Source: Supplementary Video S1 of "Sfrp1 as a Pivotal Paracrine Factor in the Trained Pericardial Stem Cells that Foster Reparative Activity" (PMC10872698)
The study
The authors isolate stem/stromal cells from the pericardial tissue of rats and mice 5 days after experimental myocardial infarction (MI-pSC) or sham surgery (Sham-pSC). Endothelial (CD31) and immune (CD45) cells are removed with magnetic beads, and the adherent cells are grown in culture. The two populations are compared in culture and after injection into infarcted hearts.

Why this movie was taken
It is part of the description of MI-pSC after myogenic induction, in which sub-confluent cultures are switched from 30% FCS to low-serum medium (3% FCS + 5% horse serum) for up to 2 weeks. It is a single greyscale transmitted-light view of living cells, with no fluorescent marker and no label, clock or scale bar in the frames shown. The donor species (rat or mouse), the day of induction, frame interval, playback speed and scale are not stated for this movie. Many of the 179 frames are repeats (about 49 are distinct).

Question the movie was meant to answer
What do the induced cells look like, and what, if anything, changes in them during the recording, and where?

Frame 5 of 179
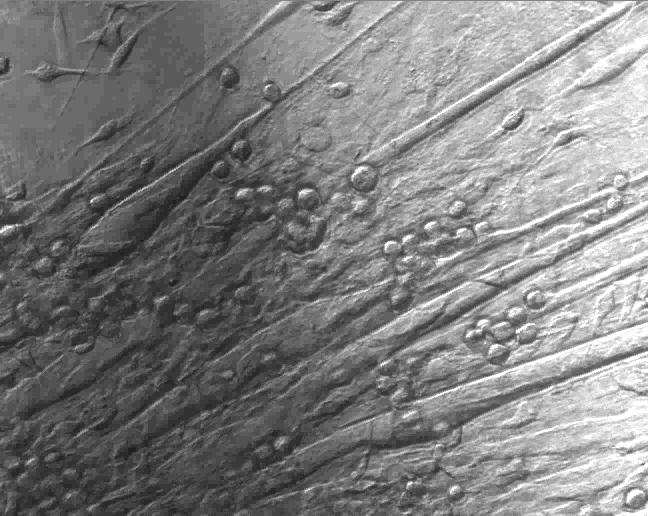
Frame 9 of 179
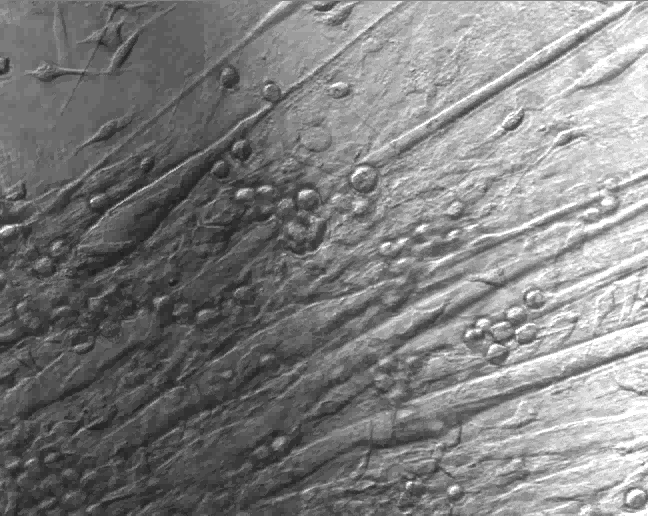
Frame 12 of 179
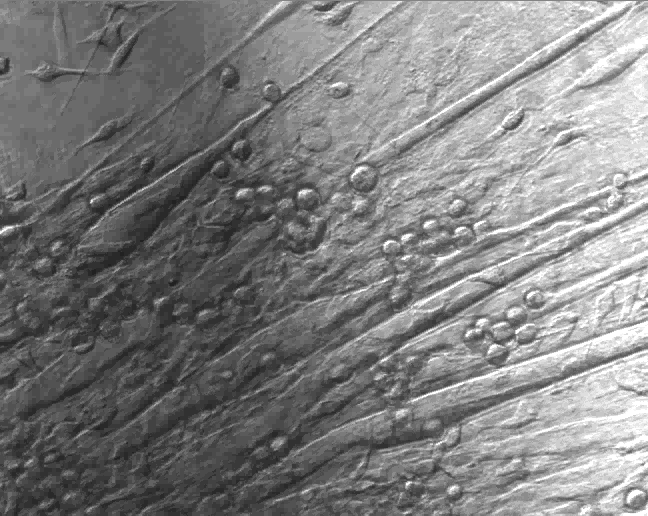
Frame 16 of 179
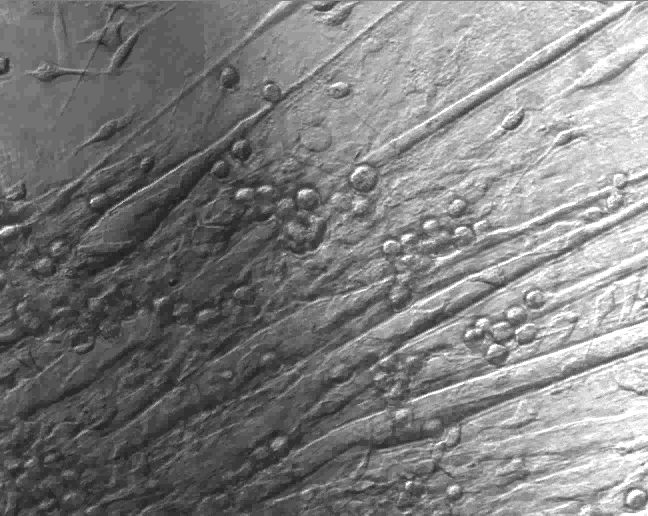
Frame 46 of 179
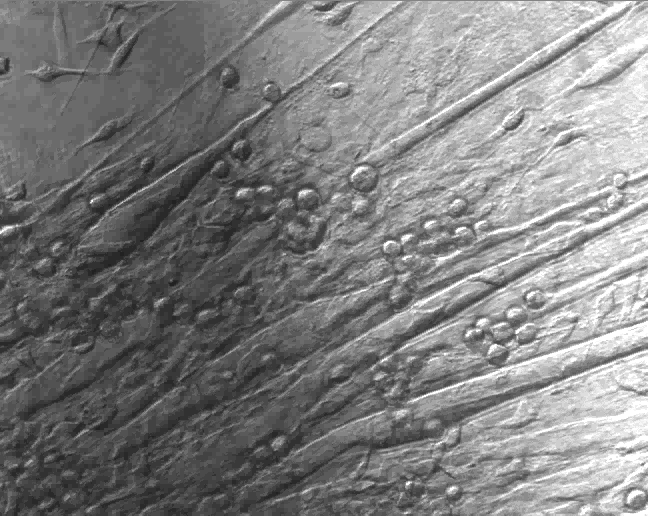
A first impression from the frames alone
Two clock-like rhythms with different periods slide past each other without locking. Leaving out three extra pulls (frames 9, 68, 143), the third tube pulls at 20, 39, 57, 76, 95, 113, 132 and 151, a steady 18-19 frames (about five distinct images). The middle/lowest pair pulls at 5, 24, 42, 57, 76, 91, 109, 124, 143, 158 and 177, averaging about 17 frames. The third tube's lag behind the pair therefore grows steadily: about -4, -3, 0, 0, +4, +4, +8, +8 frames. The slide continues through the coincidences at 57 and 76. Inference: there are two independent pacemakers. Appreciable electrical or mechanical coupling would tend to lock them or bend the slide near coincidence. Such regularity is notable for skeletal-like tubes, whose spontaneous twitching is often irregular. Coarse sampling limits precision to about one distinct image.

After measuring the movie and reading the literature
Neighbouring muscle-like tubes beat without tight locking
In one short movie of cells grown from the tissue around an injured rodent heart, two neighbouring groups of muscle-like tubes twitch eleven times each without staying in step: one keeps a steady beat, while the other looks steady only if three of its eleven twitches are left out.

The finding of two steady clocks sliding past each other is only half supported. The clock claimed for the third tube holds for 8 of its 11 beats, and weak coupling could not be tested in so short a movie.

The movie shows long, fused-looking cells, some twitching. Only 48 distinct images lie behind the 179 frames. Two motion patterns separate: the middle and lowest tubes move as one unit, and the third tube, with its row of round cells, as another.

The first unit is regular. All 11 listed beats are present, with a period of 4.51 images and 7 % interval variation. Beats per minute cannot be given because the frame interval is not stated.

The second unit also made 11 beats. Eight fall exactly five images apart. The three left out (frames 9, 68, 143) have the same spatial pattern, so they belong to the same source. Counting all, variation is 35 %. The clock has no beat where one was due at frames 1 and 169, and two retained beats (76, 95) are weak. Shuffling the unit's own intervals gives as long a lattice in about 7 % of orders, although a smooth random process does so in only 0.1 %. An irregular source, a clock with extra beats, or a faster rhythm with lost beats all remain open.

What survives is narrower: the two units are not tightly locked. Three of 11 beats of the third tube share an image with the other unit's peak and eight lie within one image, as expected by chance (2.4 and 7.2). Their phases are unrelated (p 0.64-0.81), and neither unit's intervals change with the other's timing (p 0.86 and 0.91, ten intervals each). These tests would catch tight locking in 98 % of cases but loose locking in only 27 %. The steady slide depends on the selected beats and covers about three quarters of a cycle. Small passive tugs pass between the units.

The cause was not tested. Separate triggers in poorly coupled skeletal-type tubes is an inference from myogenic and fusion genes in the population and from cell fusion. Against it, long Tnnt2-positive cells are also present, and the movie has no marker.

The paper mentions only spontaneous beating; no opened figure plots it. Myotubes firing out of step are already known, as are regular contractions. Only the cell source and the beat-by-beat comparison are new. Fast calcium recording for minutes in several fields would decide the matter.

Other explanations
1. B is irregular, and its clock comes from leaving out 3 of 11 beats: about 50 %. For: CV 35 %; omitted beats have the same origin; predicted beats missing at frames 1 and 169; shuffling B's own intervals gives an equal five-image lattice in about 7 % of orders. Against: a smooth gamma renewal process with the same mean and CV gives such a run in 0.1 %, so some rhythm is likely.
2. B is a five-image clock with extra beats that do not reset it: about 25 %. For: 3+2 = 5 at frames 57-68-76 and 132-143-151 (2 of 3 extras). Against: the third extra (frame 9) has no clock beat before it; no beat at 169.
3. B beats about every 2.5 images and many beats fall between images: about 15 %. For: those two extras fall near mid-interval, B's weight varies four-fold, no B beat spills into the next image. Against: A's conserved summed motion suggests exposure over nearly all the interval; dead time not excluded.
4. Weak or loose coupling of the two units: about 20 %, compatible with 1-3. Power for it is low (27 % at one-image jitter; coupling of 0.02-0.04 cycle per beat leaves the selected intervals unchanged in 87-54 % of runs).
5. Artefact of repeated frames, compression or focus: under 3 %. Repeats cannot make two spatial patterns; the cell-poor corner is flat apart from slow drift and the frame 101 refresh.

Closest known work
Nearest: PMC6190753 (opened in passages). Mouse myotubes on electrodes first fire somewhat randomly relative to each other, some sparse and some tonic, then synchronise across the chip (9 of 9 cultures). Same: self-active neighbouring myotubes out of step. Differs: skeletal muscle origin, electrical recording, later synchrony.
PMC5095645 (opened in passages): rat myotubes; cites earlier work that cultured myotubes become electrically independent, and finds some coupled or branched. Differs: no beat-by-beat phase between tubes in the passages read.
PMC4574010 (opened): regular spontaneous contractions of pig myotubes, so regularity is not unusual. Differs: no timing between tubes.
PMC7810870 (opened): fat stromal cells become elongated beating tubes of mixed cardiac/skeletal expression; clusters beat in synchrony. Differs: opposite outcome.
PMC517946 (opened): heart cells beating independently synchronise about 90 min after contact. Differs: cardiac, designed contacts.
PMC7712960 (opened): iPSC myotubes contract spontaneously; timing between tubes not found.
Left as new: only the cell source (post-infarct pericardial stromal cells) and a beat-by-beat comparison in one field.

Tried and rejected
Whole-region phase correlation: unreliable on blurred images, used only for direction. Exclusive-mask RMS for B: misses frames 20, 95 and 132 at its threshold, so replaced by two-template regression. Coupling fit on the eight selected beats: zero coupling with zero error is circular because the beats were chosen to be evenly spaced; not used. Uniform-placement null for B (0.02 %) is too generous; the interval shuffle (7 %) is stricter. Coincidence of A and B: 8 of 11 B beats lie within one image of an A beat, which looks like coupling but equals the shifted expectation of 7.2. Left-edge and top-fibre regions: weak motion and compression drift, no third rhythm claimed.

